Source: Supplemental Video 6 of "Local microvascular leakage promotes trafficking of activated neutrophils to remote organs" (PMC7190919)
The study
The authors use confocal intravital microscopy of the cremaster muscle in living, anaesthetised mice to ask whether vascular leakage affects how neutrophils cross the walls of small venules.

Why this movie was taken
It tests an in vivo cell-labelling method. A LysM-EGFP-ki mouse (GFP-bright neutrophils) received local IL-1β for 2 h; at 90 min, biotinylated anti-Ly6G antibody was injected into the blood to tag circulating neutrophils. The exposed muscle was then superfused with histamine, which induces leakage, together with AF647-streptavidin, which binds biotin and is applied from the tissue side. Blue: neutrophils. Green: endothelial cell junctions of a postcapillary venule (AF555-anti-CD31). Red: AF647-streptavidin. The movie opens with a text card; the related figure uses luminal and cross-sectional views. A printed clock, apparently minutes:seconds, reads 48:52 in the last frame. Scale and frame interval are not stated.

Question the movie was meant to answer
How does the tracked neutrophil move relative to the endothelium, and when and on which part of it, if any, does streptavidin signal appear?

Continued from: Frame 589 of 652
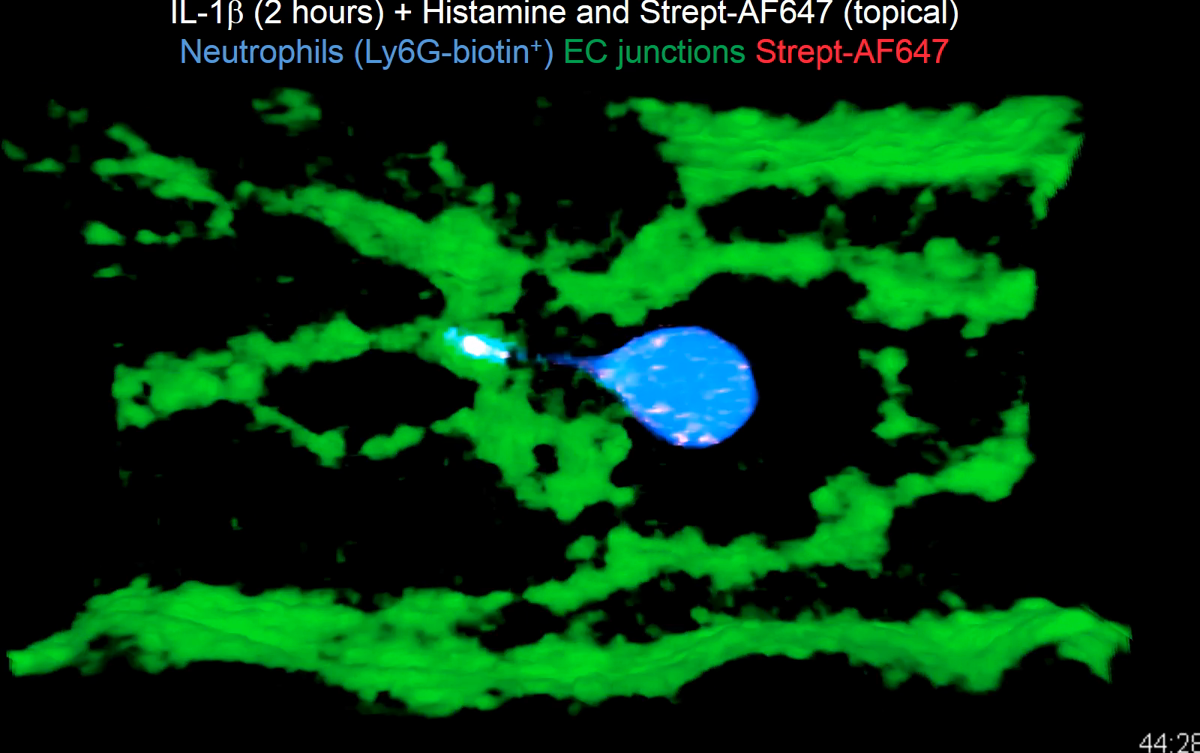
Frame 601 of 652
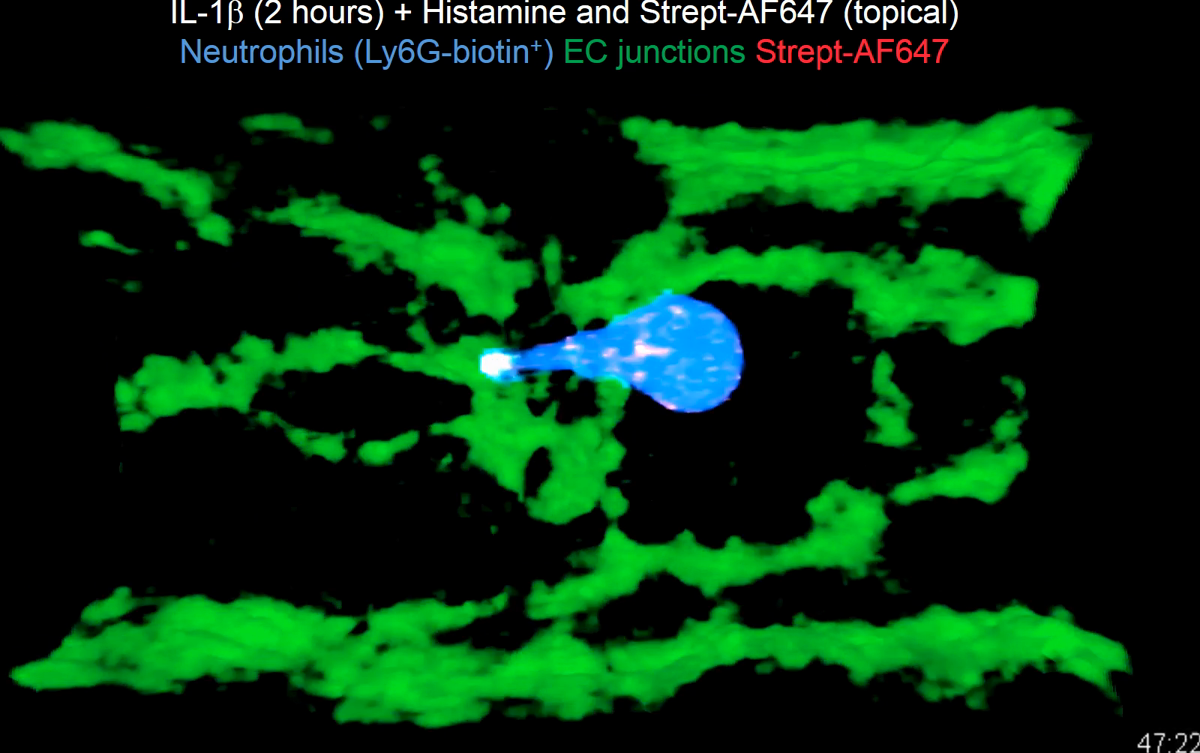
The neutrophil keeps its rear attached and begins to reel it in, so of the two outcomes I raised, retraction now looks likelier than tearing. Cytoplasm probably refills the stretched thread first: the neck swells by 45:12 and merges into a broad shoulder by 45:55, leaving a short stub at the crossing site. By 47:22 the body is a teardrop again on a tapered tail. Its front has not advanced, but the tail tip ends closer to the body by more than the nearby junctions shift, despite slipping partly back after 45:55. Rear contraction and partial loss of adhesion would explain this better than forward traction.

The streptavidin clump on the tip splits by 45:12, shrinks to a speck at 45:55, yet is a compact, dense cap again at 47:22, while the tag on the body barely changes after 45:12. The cap was therefore probably hidden at 45:55, under the junction or out of view, rather than dispersed and regathered. Less CD31 overlies the tip than before, suggesting the rear is emerging from beneath the junction. More specks and a bright cluster now mark the luminal body than at 44:28, strengthening the case that some tag has entered the lumen with the cell, although slight inward leakage could add to it. The view at 46:39 repeats 45:55.

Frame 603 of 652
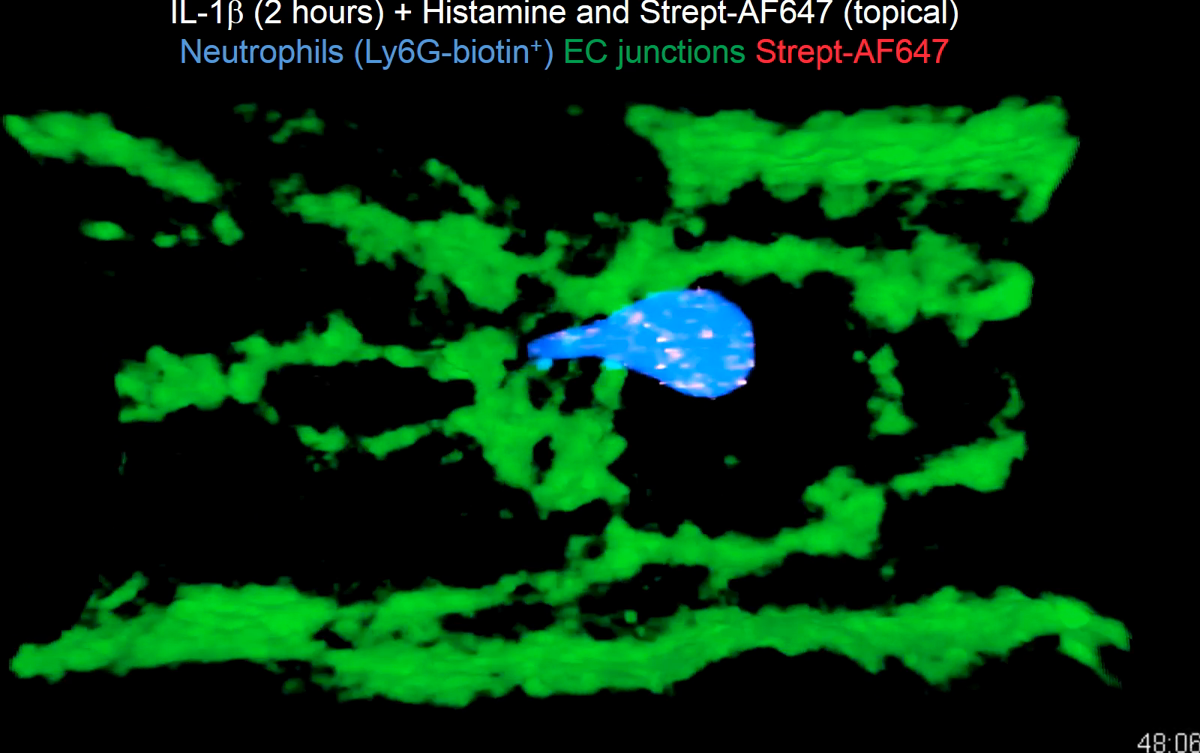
The neutrophil frees its rear from the crossing site: in under a minute the tail tip jumps toward the body by nearly half a body width, much farther than the nearby junctions shift, while the front advances only slightly. A sudden recoil fits the last adhesion or junctional grip giving way under tension, with rear contraction pulling the tail in. CD31 now touches only small spots along the tail's underside, so nearly all of the cell probably lies in the lumen, close to completing reverse TEM.

The dense streptavidin cap has vanished from the tip, leaving a blunt, almost clean end, but the tagged fraction of the luminal body is essentially unchanged and the cell's total visible tag drops by about a quarter. The cap has therefore not visibly spread forward. The tip may have torn off with its cap, so my preference for retraction over tearing is less secure, or the cap may again be hidden, as it briefly seemed to be at 45:55. No tagged fragment remains at the crossing site, but masking to the neutrophil could hide one. Either way, the returning cell carries streptavidin on its body.

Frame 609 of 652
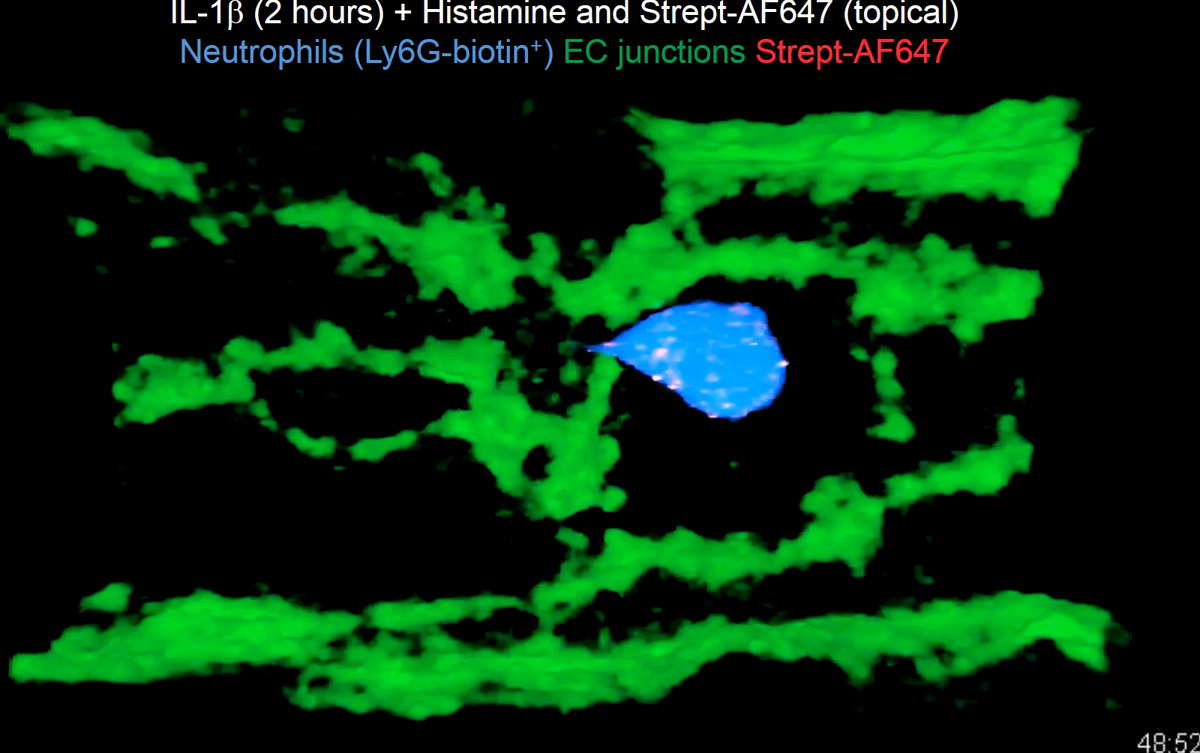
The neutrophil draws in most of its remaining tail and now sits almost wholly in the lumen, the end point expected of reverse TEM. By 48:52 the tail has shortened to a fine point. Its tip has advanced farther than the front and well beyond the shift of nearby junctions, while the body has broadened. Rear contraction is probably returning tail cytoplasm to the body. CD31 no longer clearly overlies the cell, but the point still reaches the junction's edge, so a last fine tether may remain and full release is not proven.

Streptavidin dots the whole body, with brighter clusters on the rear flank and no dense cap. Visible tag has fallen again since 48:06, so the lost cap has not reappeared as extra specks on this face; shedding with torn membrane, uptake into the cell, or a patch on the hidden side would all fit. Tag acquired mainly beneath the endothelium has still probably returned with the cell; with this method in ischaemia-reperfusion, returning neutrophils also stayed highly labelled (PMC8284598). CD31 is fragmented at the crossing site, perhaps a contact not yet resealed. Re-entry into flowing blood is not shown.

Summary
In a venule inflamed by IL-1β and made leaky by histamine, one neutrophil enters an endothelial junction, stalls and backs out. Blood-side biotin-anti-Ly6G and tissue-side streptavidin mark where its surface meets fluid from beyond the endothelium.

At 5:46 the cell overlaps converging CD31-rich borders and carries no visible streptavidin. By 12:56 it straddles the junction as two lobes, and a nearby CD31-poor gap has widened about sevenfold. At 14:47 streptavidin clumps cover the sub-endothelial lobe, while the luminal lobe is nearly clean. From about 16:14 cytoplasm returns toward the lumen, and by 19:08 only a thin tail remains at the junction.

The rear then holds for nearly half an hour, with partial slips. The body advances and slips back, and the sub-endothelial part regrows by 34:20. A second withdrawal follows by 37:58, the tail tip gives way partly by 40:08, and by 44:28 only a faint thread joins body to rear. After 47:22 the rear recoils. At 48:52 the cell is almost wholly luminal and dotted with streptavidin. Actomyosin contraction and rear adhesion probably drive and resist this withdrawal, but neither was imaged.

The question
The movie answers most of it clearly for this one cell. The neutrophil enters a junction, reverses and returns almost wholly to the lumen (frames 249, 475, 483, 603, 609). Streptavidin is absent at 5:46 (frame 153), first appears as probable specks on the far end at 6:48–7:49 (frames 233, 235), and is confirmed when shown alone at 14:47, about five times denser on the sub-endothelial lobe than on the luminal one (frame 383). It later concentrates on the trailing rear (frames 483, 561). The luminal body gains tag mainly between 40:08 and 45:12, before the rear is free (frames 571, 591), and the returning body is still dotted with it (frame 609).

Parts stay open: a fine tether may persist, re-entry into flowing blood is not shown, and inward leakage cannot be excluded, since the authors describe a companion movie as showing interstitial dextran entering the blood through leaky venules. One cell, without an untagged control, cannot establish the method's specificity or histamine's role. In other work, IL-1β alone gave negligible reversal in young mice, and with this method in ischaemia-reperfusion luminal neutrophils stayed low in streptavidin (PMC8284598).

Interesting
1. The rear stays caught long after most of the body returns. Release of the rear, rather than reversal itself, may limit exit. The delay is clear, but its cause is a guess; in outward-migrating neutrophils, CD31 signalling helps the uropod detach by limiting integrin adhesion (PMC10431918). Blocking β2 integrins or inhibiting ROCK after reversal starts, while imaging adhesion and myosin, could separate adhesion from contraction failure.

2. Streptavidin packs into a rear cap that fades at 34:20, returns by 37:58, nearly vanishes at 45:55, returns by 47:22 and is gone after the recoil. The earlier losses probably reflect, at least in part, a cap hidden by the body or junction. At the recoil, visible tag drops without a matching gain on the body, so shedding, uptake or hiding fits better than forward spread. A monovalent streptavidin, a second membrane label and unmasked channels viewed from both sides would test these, and whether tagging itself slows release.

3. The sub-endothelial part regrows before the second withdrawal, so direction may be undecided while the passage is open. I am moderately sure of the regrowth, less of its meaning. Imaging junctional VE-cadherin and a neutrophil polarity reporter, with tissue chemokine gradients altered, would test this.

